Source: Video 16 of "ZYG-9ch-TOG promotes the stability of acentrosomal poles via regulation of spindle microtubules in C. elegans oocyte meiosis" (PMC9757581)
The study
The authors study how spindle poles without centrosomes are kept stable in C. elegans oocyte meiosis. They deplete pole-associated proteins, and use fluorescence recovery after photobleaching (FRAP) to compare protein turnover at oocyte spindle poles and at the centrosome-containing poles of mitotic embryo cells.

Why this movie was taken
It is the mitotic part of the FRAP experiment on ASPM-1, a microtubule-binding protein enriched at poles. It shows the spindle of the EMS cell in a live 4-cell embryo, with no depletion treatment described. Green: GFP::ASPM-1. Magenta: mCherry::histone (chromosomes). Single merged panel. The pole on the left is photobleached with a 405 nm laser (5 repetitions of 100 ms); the pole on the right is not bleached. Spinning disk confocal; the methods give 5-10 s between images. The printed clock runs from -10 s to 100 s; zero is presumably the bleach, but this is not stated. Scale bar 5 µm.

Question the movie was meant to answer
After one pole is bleached, does its GFP::ASPM-1 signal return, and if so how fast and how far, compared with the unbleached pole?

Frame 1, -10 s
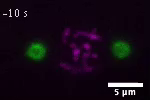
The EMS blastomere is preparing to divide, with two centrosomes already on opposite sides of condensed chromosomes that have not yet aligned. GFP::ASPM-1 is concentrated in two round bodies about 2.5-3 µm across and roughly 12 µm apart, with little visible signal between them. Histone marks separate rod-like chromosomes scattered over a region 6-7 µm wide, some along its margin as in a prophase nucleus. This suggests late prophase or early prometaphase; without a nuclear envelope marker, I cannot tell whether the envelope has broken down.

In C. elegans mitotic cells, each centrosome is a centriole pair inside a pericentriolar scaffold built on SPD-5, which nucleates microtubules. ASPM-1 binds microtubules, associates with LIN-5 and dynein, and gathers near minus ends. The slightly dimmer centre of the pole to be bleached would fit ASPM-1 surrounding the centrioles, though at this resolution that is tentative.

Bleaching will destroy fluorescence at one pole while presumably leaving its protein in place. Any recovery must then come from unbleached ASPM-1 arriving, either by exchange with bound molecules or by net addition if the centrosome is still growing. The other pole helps separate these possibilities and reports imaging fade. The two poles do not start equal: the target is about a quarter brighter than its partner, so equal brightness later would not by itself mean full recovery.

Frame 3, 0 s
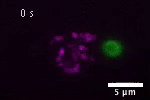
The laser has now erased the GFP::ASPM-1 fluorescence of the target centrosome. This pole was fully bright at -5 s and cannot be told from background at 0 s, so zero is the first image after the bleach and recovery starts from almost nothing. The centrosome itself is presumably still there, filled with dark ASPM-1, although this frame alone cannot exclude laser damage; returning signal would argue against that. The bleach is local: the opposite pole stays about as bright as before and now shows a faintly dimmer centre, as the target did, which mildly supports ASPM-1 surrounding the centrioles.

Chromosomes remain condensed and unaligned, several around the edge of a darker interior, so the cell is still in late prophase or early prometaphase. Chromosomes and unbleached pole moved together by about 1 µm toward the bleached side, mostly after -5 s. This could be movement of the whole assembly within the cell or of the embryo; without a cell outline I cannot tell.

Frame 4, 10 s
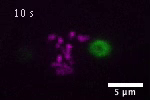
Fluorescent ASPM-1 is already returning to the bleached centrosome: ten seconds on, a faint round patch about 2 µm across lies where that pole should be, still far dimmer than its partner. The centrosome therefore still binds ASPM-1, which argues against gross laser damage. The incoming molecules probably come from the cytoplasm, replacing dark ones or adding to a growing pole; one faint time point cannot separate these. The unbleached pole shows no obvious loss, and its dim centre is now clearer, strengthening the case for ASPM-1 surrounding the centrioles.

Meanwhile the chromosomes have drawn into a narrower band across the pole-to-pole axis, with a few outliers, and the dark interior is gone. This fits prometaphase, with microtubules probably capturing and aligning chromosomes after the nuclear envelope became permeable. The unbleached pole moved almost 2 µm toward the bleached side, farther than the chromosomes, and the poles are now nearer 11 than 12 µm apart, so the spindle is probably drawing together as well as drifting.

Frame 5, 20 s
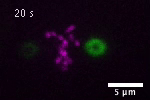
The bleached centrosome keeps gaining fluorescent ASPM-1, though slowly: at 20 s it has about a fifth of its partner's signal, roughly twice what it had at 10 s. The signal now fills a round body about 2.5 µm across, but not evenly. The side facing the chromosomes is about a third brighter than the outer side, whereas this pole was nearly even before bleaching and the unbleached pole is not biased inward now. Incoming ASPM-1 therefore probably arrives or binds faster on the spindle side, perhaps because microtubules there deliver it or offer more minus ends, while some reaches the whole pole from the cytoplasm. The steady return further argues against gross damage. The unbleached pole, with a distinct dark centre, is nearly a fifth brighter than at 0 s, so net loading may be adding to exchange, though better focus could look the same.

The spindle is compacting. The poles moved toward each other by roughly similar amounts, from nearly 11 to about 9.5 µm apart, which whole-cell drift alone cannot explain. Most chromosomes have gathered into a narrow column between them, while a few still splay toward either pole. Prometaphase congression is therefore incomplete; forces through newly formed kinetochore attachments may be drawing the poles inward as the nuclear space collapses.

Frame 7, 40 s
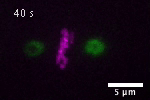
The EMS chromosomes have completed most of congression, and fast: at 30 s they were still a loose cluster with outliers on the bleached-pole side, but by 40 s they form a plate about 6 µm long and little over 1 µm thick. A small loop at one end and a dim piece beside the plate remain less tidy, so this is late prometaphase or early metaphase. The poles stayed about 9.5 µm apart until 30 s, then closed to about 8.6 µm as the plate formed, consistent with kinetochore attachments coming under balanced tension.

The bleached centrosome keeps regaining ASPM-1, now about half as bright as its partner, and its chromosome-facing side is about one and a half times as bright as its outer side. The ratio overstates recovery, because this pole began a quarter brighter and the unbleached pole dimmed by nearly a fifth after 30 s; against its own starting level the bleached pole is nearer 35-40%. The partner's dark centre blurred as it dimmed, so a focus shift is likely, though imaging fade or ASPM-1 loss could contribute. The bleached pole's own gain is nonetheless clear, and exchange and growth remain unseparated.

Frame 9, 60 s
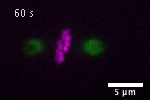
The bleached centrosome is still taking up fluorescent ASPM-1, most of all on the side facing the chromosomes. The inward bias present since the first tens of seconds now reads as a crescent, with the dim region on the outer side. Spindle microtubules probably offer more binding sites there or carry ASPM-1 poleward, perhaps with dynein, although a tilted or off-centre section through the pole could look similar. The crescent's brightest part reaches about four fifths of the partner's brightest level, but the pole as a whole has about two thirds of its partner's signal and under half of its own starting level. The unbleached pole's dark centre returned at 50 s, then blurred as it dimmed again, supporting focus changes as one cause of its fluctuation, so the narrowing gap overstates recovery. The unbleached pole is only slightly biased inward so far.

The spindle has reached a near-steady metaphase length, its poles holding about 8.5 µm apart. The plate, about 6 µm long until 50 s, now measures nearer 5.5 µm, slightly tilted and made of two staggered, overlapping segments; this is either closer packing or a different section through the plate. With no full-length split or pole separation, this is not evidence of anaphase.

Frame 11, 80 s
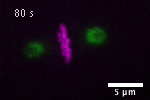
The EMS spindle is now turning as a unit while holding its chromosomes at metaphase. The pole-to-pole axis swings steadily by about 13°, with the unbleached pole moving sideways about 1.6 µm and the bleached pole about 0.4 µm the opposite way. The plate turns the same way, by more, becoming straighter and nearly perpendicular to the axis. Pulling on astral microtubules by cortical dynein with LIN-5, which are needed to orient the EMS spindle (PMC11030239), could cause this, but neither cortex nor microtubules are visible; that orientation is normally set before nuclear envelope breakdown, so this is probably a later adjustment or sway. The poles are slightly farther apart, nearer 9 µm, through elongation or less out-of-plane tilt; without chromatid separation, this is not anaphase. The plate is again over 5.5 µm long, so its shortening at 60 s was probably a change of section, not lasting compaction.

The bleached centrosome gains little further ASPM-1, reaching about half its own starting level and staying near three fifths of its partner, so recovery is slowing short of its partner. The unbleached pole, its dark centre visible again, is now also about a third brighter toward the chromosomes. The crescent therefore partly reflects ASPM-1's normal distribution at this stage. It does not explain the whole bias, because the bleached pole showed it well before its partner did.

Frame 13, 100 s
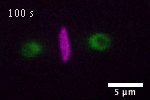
The EMS spindle stays in metaphase, swings partly back and lengthens. The axis reverses about 6-7° of its earlier turn, mostly before 90 s, as the unbleached pole returns part of the way; the earlier swing was thus partly a sway rather than a one-way rotation, as shifting cortical pulls or movement of the embryo could produce. The poles move apart from about 8.8 to 9.6 µm, almost all after 90 s. Tilt alone would need a depth offset of nearly 4 µm between poles that both remain visible, so some real elongation is likely, probably from pulling on astral microtubules or sliding within the spindle. The chromosomes form a smooth plate about 5.2 µm long with no gap, so sister separation has not visibly begun.

The unbleached pole now shows a clear dark centre displaced outward and much stronger ASPM-1 toward the chromosomes, supporting the crescent as the normal metaphase pattern. The bleached pole shares this bias. It has regained about 55% of its own starting signal, or about 60% after allowing for its partner's dimming, with less than a tenth added since 80 s. Most of its deficit is on the outer side, where its partner has also lost signal. Because the partner showed no matching gain, exchange probably dominates over growth, though imaging fade could hide some growth. ASPM-1 thus turns over substantially within 100 s; the final plateau and immobile fraction require fade-corrected curves from several cells.

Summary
The EMS cell builds its mitotic spindle between two centrosomes that hold ASPM-1 around a dark, probably centriolar, centre. At -10 s, poles about 12 µm apart flank condensed, scattered chromosomes, in late prophase or early prometaphase. By 0 s the laser has erased one pole's fluorescence, yet ASPM-1 is returning faintly at 10 s, so that centrosome still binds it. From 10 to 40 s the chromosomes gather from a loose cluster into a plate, while the poles close from nearly 11 to about 8.6 µm. Kinetochore attachment and microtubule forces presumably drive this, though neither is labelled. The spindle holds near 8.5 µm at 60 s, swings about 13° by 80 s, swings about half of that back by 100 s, and lengthens to about 9.6 µm without visible sister separation. Meanwhile ASPM-1 refills the bleached pole, from 20 s on more strongly toward the chromosomes. Exchange with unbleached cytoplasmic protein probably dominates, with some growth possible.

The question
ASPM-1 fluorescence does return, substantially but not fully. Relative to its partner the bleached pole has about 2% of the signal at 0 s, a tenth at 10 s, half at 40 s, two thirds at 60 s and just over three quarters at 100 s. These ratios flatter it, because it began a quarter brighter: against its own starting level it reaches about 55% by 100 s, or about 60% after correcting for its partner. Half of that return is in place by about 30-40 s, and gains are small after 80 s. So at least half of the ASPM-1 at this mitotic pole turns over within 100 s. That is unlike the SPD-5 scaffold, which showed no recovery in metaphase-arrested C. elegans embryos where AIR-1 exchanged rapidly (PMC4533240). The movie answers clearly that signal returns, but only partly how fast and how far: the partner first brightens and then dims, focus shifts, and the spindle is still assembling. A half-time, plateau or immobile fraction needs fade-corrected measurements from several cells. In the study's oocyte ASPM-1 movie the bleached pole also recovers over about two minutes, but its partner brightens too, so one movie of each cannot rank the rates.

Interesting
1. ASPM-1 returns unevenly. The bleached pole is brighter toward the chromosomes by 20 s, when its partner is not; the partner develops the same bias from about 50 s and strongly by 100 s. ASPM-1 may follow spindle-microtubule minus ends and exchange faster on the spindle side. I am fairly confident of the bias, less of its cause, since tilt could contribute. Z-stacks with labelled tubulin and centrioles in bleached and unbleached cells, plus brief microtubule depolymerization, would test it.

2. The poles converge during congression, then separate before visible anaphase. The EMS cell in the study's ZYG-9 movie does the same, from nearly 10 to about 7.5 and back to nearly 10 µm, so this is probably usual. Inward kinetochore forces may give way to cortical pulling or microtubule sliding. Shortening is fairly certain; late elongation is less so because of possible tilt. Three-dimensional pole tracking, kinetochore disruption and acute LIN-5 inactivation would separate these forces.

3. The spindle turns about 13° between 60 and 80 s, then 6-7° back, the unbleached pole moving farther both ways. In the ZYG-9 movie the spindle also turns in metaphase, and again the unbleached pole moves farther. Unequal cortical pulling could explain this, but so could embryo movement or reduced pulling on a laser-treated pole. The turn and its reversal are clear, the cause uncertain. Imaging cell outlines, unbleached controls and swapping the bleached pole by its anatomical position would test it.

